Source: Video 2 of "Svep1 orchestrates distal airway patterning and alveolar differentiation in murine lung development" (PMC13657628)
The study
The authors examine lungs of mouse embryos lacking Svep1, a gene encoding an extracellular matrix protein, and ask what it does in airway branching and later lung development. They use fixed embryonic lungs and whole lungs grown in culture.

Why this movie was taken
It follows branching live in one untreated Svep1-/- (homozygous knockout) lung, dissected at embryonic day 12.5 and cultured on a transwell insert in DMEM/F12 medium. Video 1 is the Svep1+/+ counterpart; Video 3 is another Svep1-/- explant. The view is a single greyscale panel that appears to be transmitted light, with no fluorescent marker. According to the methods, images were taken every 10 min over 48 h on a Keyence BZ-X800 microscope. The file has about 291 distinct images among 582 frames, so many are repeats. No clock, scale bar or label is visible in the frames supplied, and lobes and orientation are not marked.

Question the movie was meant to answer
How do the airway branches and the outline of the lung change over two days in culture when Svep1 is absent?

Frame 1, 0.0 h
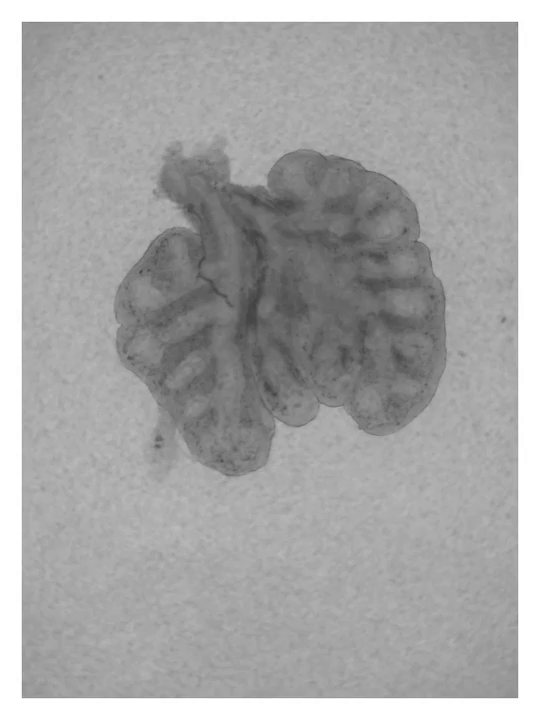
The lung is a branching epithelial tree inside mesenchyme, wrapped by a thin mesothelium. In unlabelled transmitted light, the airways and their fluid-filled lumens look pale against denser mesenchyme. In mouse lungs generally, FGF10 from distal mesenchyme drives bud outgrowth, SHH from the epithelium feeds back to restrain it, and matrix and luminal pressure help shape where tips extend or split; the part played by airway smooth muscle is disputed [PMC7835514]. SVEP1 is a large secreted matrix protein, so this knockout asks how branching and lobe shape proceed without it. Growth factors carried by blood are absent in culture, so the explant must rely on its own tissue signals.

At the start, this Svep1-/- lung already has a well-formed tree. The trachea, with ragged cut tissue at its end, leads into a slimmer side that is probably the single left lobe: one long axial bronchus gives off a row of lateral branches ending in swollen buds. The broader side, probably the right lung, has several lobes, with rounded buds along its edge and smaller lobes near the midline. Early lobation and lateral branching have therefore occurred without SVEP1. The margin is smooth and continuous with shallow clefts, and the thin dark line across the bronchus is probably a blood-filled vessel. One frame cannot show whether this pattern is abnormal.

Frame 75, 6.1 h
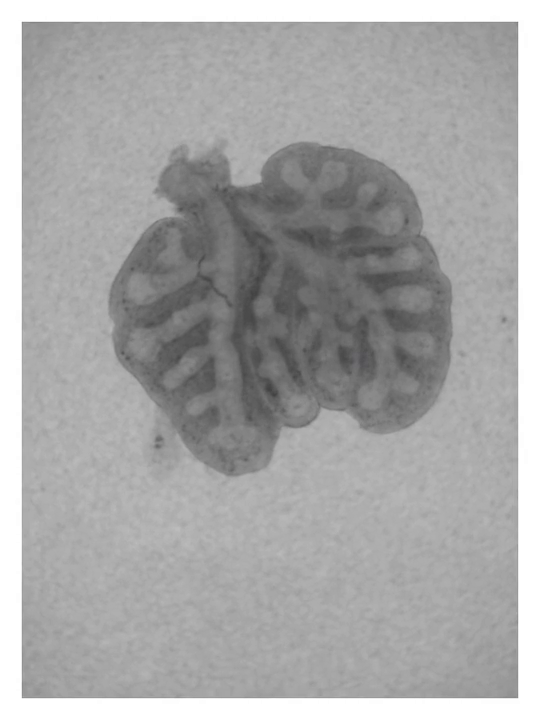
The explant is settling and spreading on its membrane while its airway tree stays intact. The lung widens by only a few percent, mostly sideways and at the cranial ends of the lobes, while the left lobe's caudal tip hardly advances. Over the same hours the epithelial tubes become sharply distinct from the mesenchyme, including in the crowded medial lobes. These gradual changes suggest that the tissue is flattening and bringing overlapping airways into one plane, so most branches that now look new were probably present already.

The mesenchymal rim outside the buds is wider, especially over the cranial right lobe, and the scalloped margin is smoother. Mesenchyme and mesothelium have therefore spread at least as far as the epithelial tips have advanced; proliferation may add to this, but cannot be separated from flattening here. Paired buds in that lobe look more clearly forked, though they were already faintly paired at the start, so I would not yet count a new split. The left lobe keeps its axial bronchus and lateral series.

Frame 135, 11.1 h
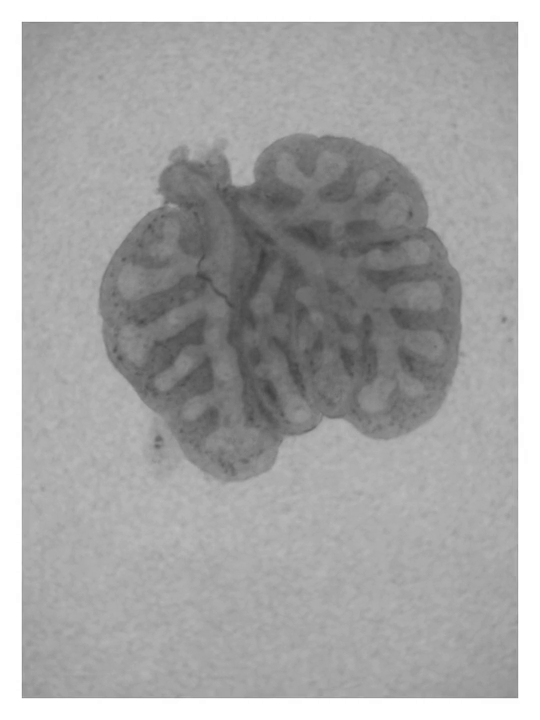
The epithelial tips and their covering mesenchyme are now advancing together. The lung gains about another 6% in width and 3% in length, at a steady pace, and the mesenchymal rim beyond the lateral buds keeps roughly the same thickness. The mesenchyme is therefore no longer clearly outpacing the tips, as it seemed to earlier. Growth probably contributes, though continued flattening could also carry both layers outward.

The buds mainly elongate and swell. A mid-left lateral branch extends toward the margin, and several caudal right buds broaden, one with a blunter, squarer end. Tips commonly widen before they split, but no new cleft is convincing here, and the paired cranial right buds keep their forked form. The medial lobes press closer to the caudal right lobe, making the notch between them shallower.

Dark specks dot the peripheral mesenchyme, especially in the left lobe. They were present from the first frame, and although some now stand out more sharply, their number has not clearly risen. They may be dying cells, engulfed debris or trapped blood cells; without a marker they cannot be attributed to SVEP1 loss.

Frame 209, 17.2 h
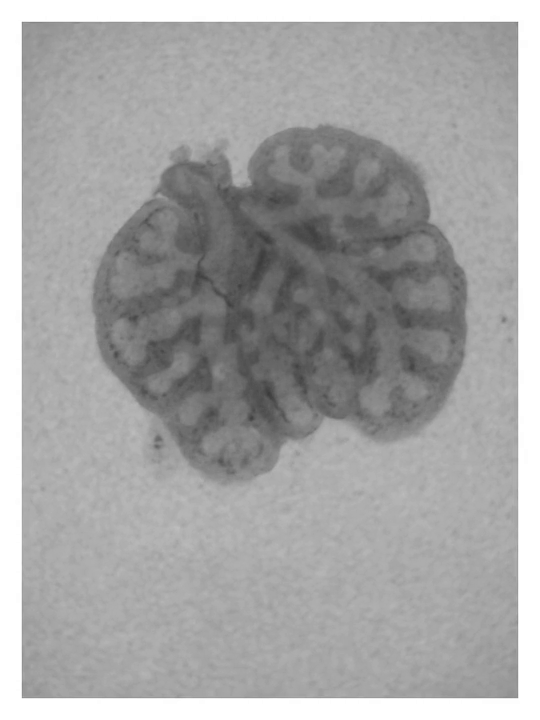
The epithelium has moved from elongating to splitting its tips. In the cranial right lobe, the bud nearer the lateral edge in the forked pair flattens, then gains a notch by about 14 h that deepens into a persistent heart shape. This is the first convincing new bifurcation. The mid-left lateral branch also resolves into two terminal lobes, the blunt tip of the first left lateral branch becomes lobed, and several caudal right buds become squarer or shallowly notched. The widening noted earlier therefore does precede splitting here, so tip bifurcation can proceed without SVEP1; whether its timing or frequency is normal cannot be judged from this lung alone.

The whole lung expands only about 3% in each direction, and beside the caudal right buds the mesenchymal rim thins slightly as the tips advance, which suggests local tip growth as well as flattening. Over the left lobe and the cranial right lobe the rim does not clearly thin, so mesenchyme still keeps pace there. Cleft formation probably combines FGF10-driven growth with restraint by matrix or smooth muscle, neither visible here. Dark specks gather around the cranial left buds, but those buds keep enlarging.

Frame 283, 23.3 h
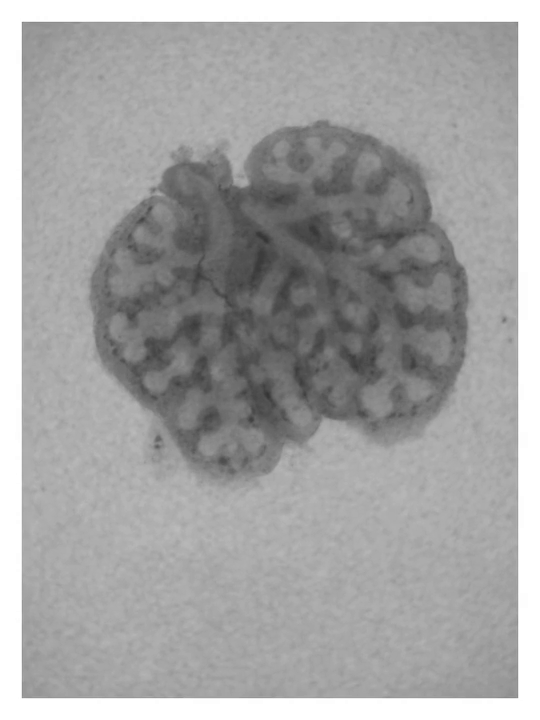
The epithelium is now adding side buds along its stalks as well as splitting its tips, inside a lung whose outline gains only about 1–2% in width and 1% in length. Along the caudal side of the cranial right bronchus, a single peg becomes a row of three or four by about 22 h. In the left lobe, the axial bronchus, until now smooth on its medial side, grows two knobs, and the first lateral branch gains small rounded buds on its caudal side. These sharpen steadily and persist, so they are probably new lateral buds, though buds rising into focus could contribute. Stalks can therefore probably start buds without SVEP1.

The tips keep dividing. The cranial right heart opens into two diverging arms, the left lobe's caudal terminal bud splits into two arms, and the blunt caudal right buds acquire notched, bilobed ends, confirming that their earlier squaring led into bifurcation. Branching thus continues without rapid lobe enlargement; local growth and reshaping probably carry it, with mesenchyme or matrix restraining the clefts.

In the medial lobes, sharper rounded profiles could be new buds or existing ones entering view. A pale fringe spreads beyond the caudal right buds, probably migrating mesenchymal or mesothelial cells. Specks now line more of the periphery, yet buds beside them still subdivide.

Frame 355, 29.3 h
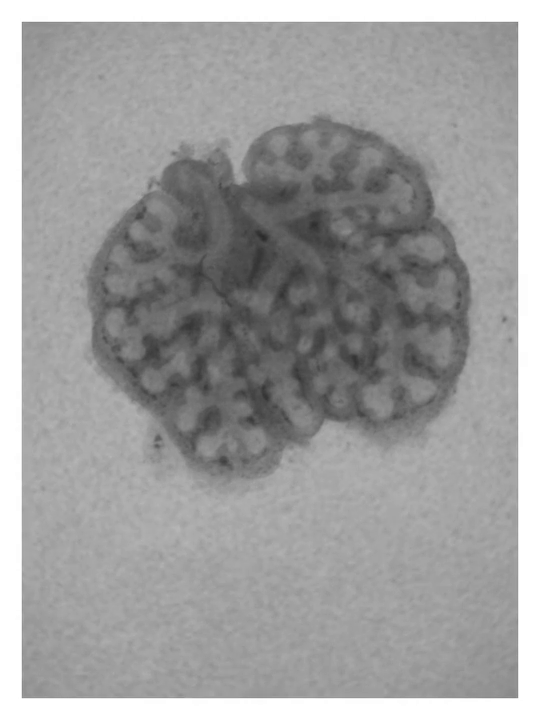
The epithelium keeps refining its tips and enlarging its new side buds while the whole lung expands only about another 1%. In the cranial right lobe, the row of pegs on the caudal side of the bronchus rounds up into separate buds, and the buds along the cranial margin spread apart, with wider wedges of dark mesenchyme between them. The lobe's lateral end becomes broader and squarer, possibly preparing to split again. In the left lobe, the medial knobs on the axial bronchus lengthen into short branches, and a round bud on the caudal side of the first lateral branch becomes outlined by dark mesenchyme. Clefts in the caudal right lobe deepen modestly, and the two arms at the left lobe's caudal tip become more discrete. Growth and cell rearrangement at the tips, with restraint at clefts and stalks, probably produce this slow, continuous change, although neither can be resolved here.

In the crowded medial region, rounded profiles gain pale centres and darker surroundings, probably airway tubes seen end-on as the tissue thickens or reorganises; I would not count them as new branches. The lateral buds of the caudal right lobe now lie close to the margin, so the rim offers little room for outward growth. The trachea and main bronchi keep their layout, and the peripheral specks still do not coincide with bud collapse.

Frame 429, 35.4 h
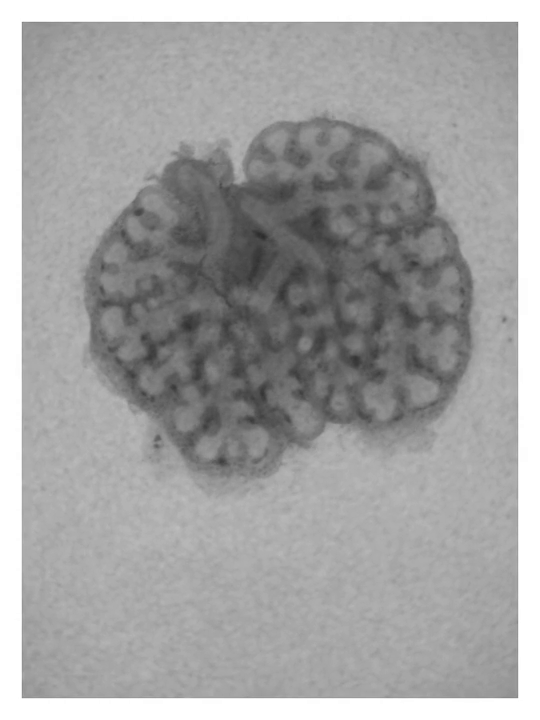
The epithelium continues to add side buds, now along the left lobe's mid-lateral branch, whose cranial side was nearly smooth at 29 h. One knob appears there by about 31 h, and a short row of small knobs is clear by 32–33 h and persists. The knobs appear in place and sharpen steadily, so these are probably new lateral buds, although buds rising into focus could contribute. They face the round bud that the first lateral branch had already formed, so the mesenchyme between these two branches is filling from both sides. The long, smooth tube near the caudal midline becomes indented and lobed, with a rounder end. Side budding in this Svep1-/- lung is thus a repeated process that spreads to further stalks.

The whole lung widens by only about 2% and hardly lengthens, so the new buds mainly carve up existing mesenchyme. Over the cranial right lobe, the thinning rim now follows individual tips, making the margin scalloped again. The pale fringe extends farther beyond both caudal ends while the buds there barely advance, consistent with outer cells migrating onto the membrane. Specks persist without bud loss.

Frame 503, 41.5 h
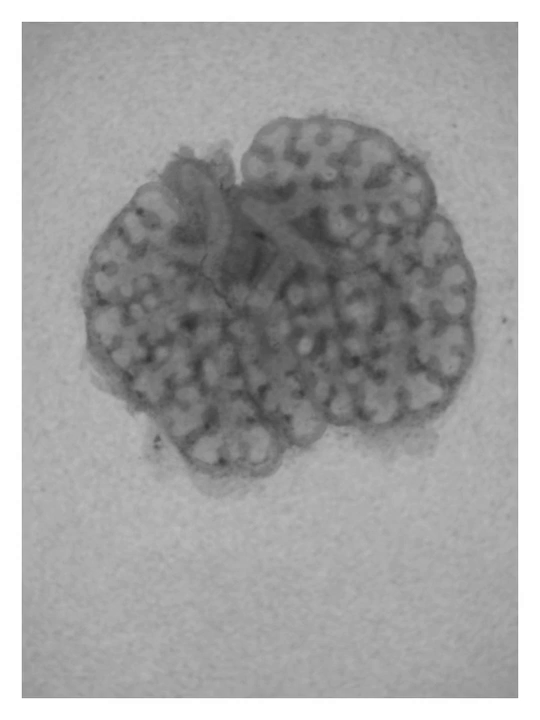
The epithelium continues to subdivide at a slow, steady pace while the lung widens by only about 1–2% and barely lengthens. In the cranial right lobe, the broad lateral end splits into two rounded tips by about 38 h, so its earlier squaring did lead into a bifurcation. In the left lobe, the knobs on the mid-lateral branch round up into small, separate profiles by about 38 h and persist, which strengthens the case for side budding, although buds pointing toward the viewer would look similar. In the caudal right lobe, the lateral tips become more lobed and the blunt caudal bud gains an uneven, notched end, so branches that have already split are probably starting another round. A knob on the stalk of the forked cranial right bud turns into a small ring by about 40 h, which fits a side bud whose lumen is now seen end-on.

Mesenchyme between the tips is now divided into short, narrow wedges, and many lateral buds almost touch the margin. Limited space may favour repeated small splits over elongation, but declining growth in culture could also contribute. The main bronchi keep their layout, the outer fringe advances only a little and no bud regresses, so branching without SVEP1 remains active this late.

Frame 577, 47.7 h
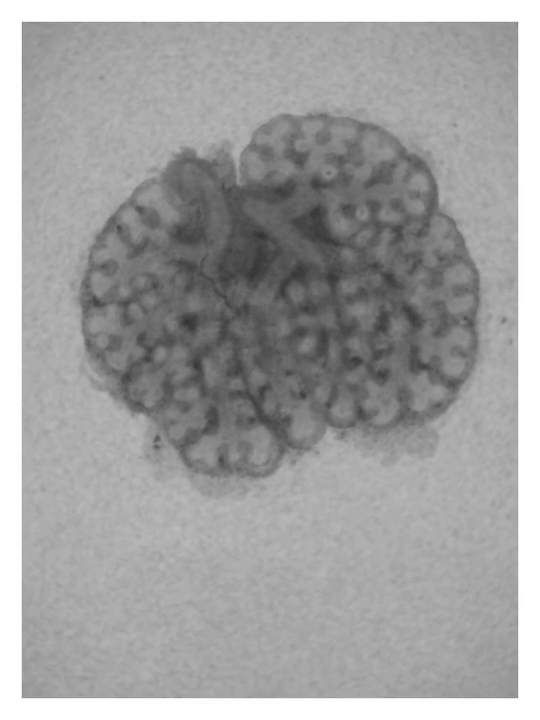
The epithelium is still splitting its tips at the end of two days, while the lung widens by only about 2% and lengthens even less. In the caudal right lobe, the clefts between paired lateral tips sharpen, and those tips round up against the margin. At the left lobe's caudal end, wedges of mesenchyme cut more clearly between the terminal buds. These changes are gradual and mostly deepen existing splits, probably through continued tip growth around restrained clefts.

In the cranial right lobe, the ring on the stalk persists and sharpens, and a second, only a faint slit before, becomes clear in one of the side buds on the opposite, caudal side of the bronchus. Both fit small buds whose lumens are seen end-on, though rounded cells or debris in a lumen could look similar.

The mesenchymal rim thins further, but the scalloping of the margin does not deepen and the outer fringe does not advance, so the outline is nearly settled. No major branch collapses, and this Svep1-/- explant sustains branching throughout; whether its pattern or rate is abnormal cannot be read from one lung.

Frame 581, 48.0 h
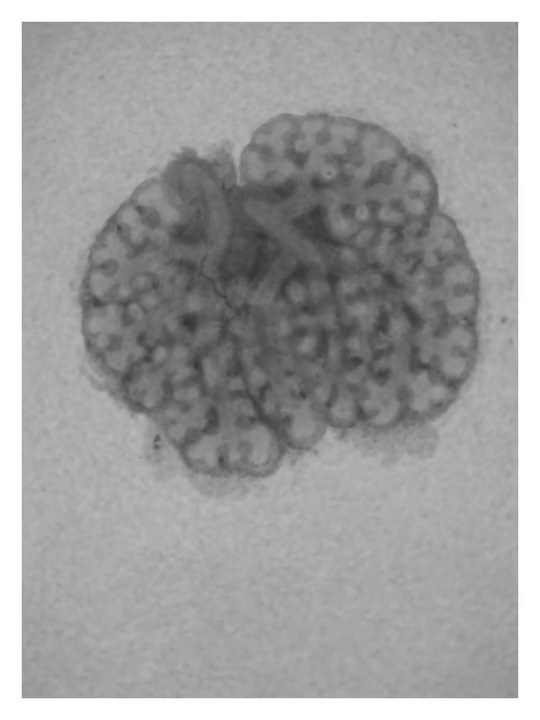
The lung did not visibly change over these last 20 minutes: the buds, clefts, mesenchymal wedges and outer fringe keep their shapes and positions. That fits the slow pace seen throughout, in which a tip takes several hours to widen and notch, so a third of an hour is too short to show growth or splitting. It does not show that branching has stopped.

Both small rings in the cranial right lobe persist unchanged, so they are stable structures, but whether they are tubes seen end-on or material in a lumen remains open. The movie therefore ends with the epithelial tree intact and its lateral tips close against a thin rim, without SVEP1. Most of the outline's expansion came in the first half of culture, while much of the tip subdivision came later, within a nearly fixed outline.

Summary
The embryonic lung grows as an epithelial tree inside mesenchyme. In mouse lungs generally, FGF10 drives bud outgrowth and SHH feedback and matrix shape it, while the role of smooth muscle is disputed [PMC7835514]. This Svep1-/- explant began with lobes, a trachea and lateral branches ending in swollen buds. During the first 11 h it widened by about 10% as tissue spread on the membrane and the tubes became distinct; flattening and growth cannot be separated here. Buds then elongated and broadened. From about 14–17 h, tips notched and split, first convincingly in the cranial right lobe, then by 23 h in the caudal right lobe and at the left lobe's caudal tip. Probable side buds appeared from about 19–23 h along the cranial right bronchus and in the left lobe, and along a further left branch by about 31–33 h. Splitting continued to about 48 h, while the lung widened by only about 5% after 29 h. Mesenchyme became narrow wedges between tips, and its rim thinned. The main bronchi kept their layout and no major branch collapsed.

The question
Without SVEP1, the airways keep elongating, splitting their tips and probably budding from stalks for two days. Few, large buds at 11.1 h become many small, closely packed ones by 29.3 h, with further subdivision at 41.5 and 48.0 h. The outline broadens by about 23%, lengthens by about 12% and gains about 40% in area, mostly early; its margin ends gently scalloped and close against the tips, with shallower clefts between the caudal lobes. The wild-type lung in Video 1 also splits tips, forms side buds by about 14–17 h, shows end-on rings and ends scalloped, so none of these is in itself abnormal. Its area grows by about 60%, but so does that of the other knockout (Video 3), so outline growth does not separate the genotypes. The authors describe ectopic branching on the left lobe in Video 3. Here the small buds packed between the first two left lateral branches are candidates, but wild-type lungs bud there too. Whether branching is excessive, early or misplaced needs replicates and counts, and overlapping tubes make counting unreliable.

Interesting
1. The lobes expand unevenly: cranial and lateral margins advance, while the left lobe's caudal tip barely moves. Regional growth could differ, or adhesion could anchor the caudal tissue. I am confident of the asymmetry, but not of its cause. EdU labelling and tracking of mesenchymal landmarks, in both genotypes, would test this.

2. A pale fringe spreads beyond the caudal ends, where the lobes advance least, and then nearly stops. Mesothelial or mesenchymal cells are probably migrating onto the membrane. I see no comparable caudal fringe in the wild-type Video 1 or the other knockout, though their harsher contrast could hide it, so it may belong to this explant rather than the genotype. Confidence is moderate. WT1 and PDGFRA staining would identify the cells.

3. Dark specks are present from the start, stay about as numerous for roughly 20 h, then increase in the left lobe's periphery, yet neighbouring buds keep splitting. They could be dying cells, engulfed debris or blood cells; my confidence in any one is low. Cleaved caspase-3, macrophage and TER119 staining would separate these, and comparison with fresh and wild-type lungs would separate culture from genotype effects.

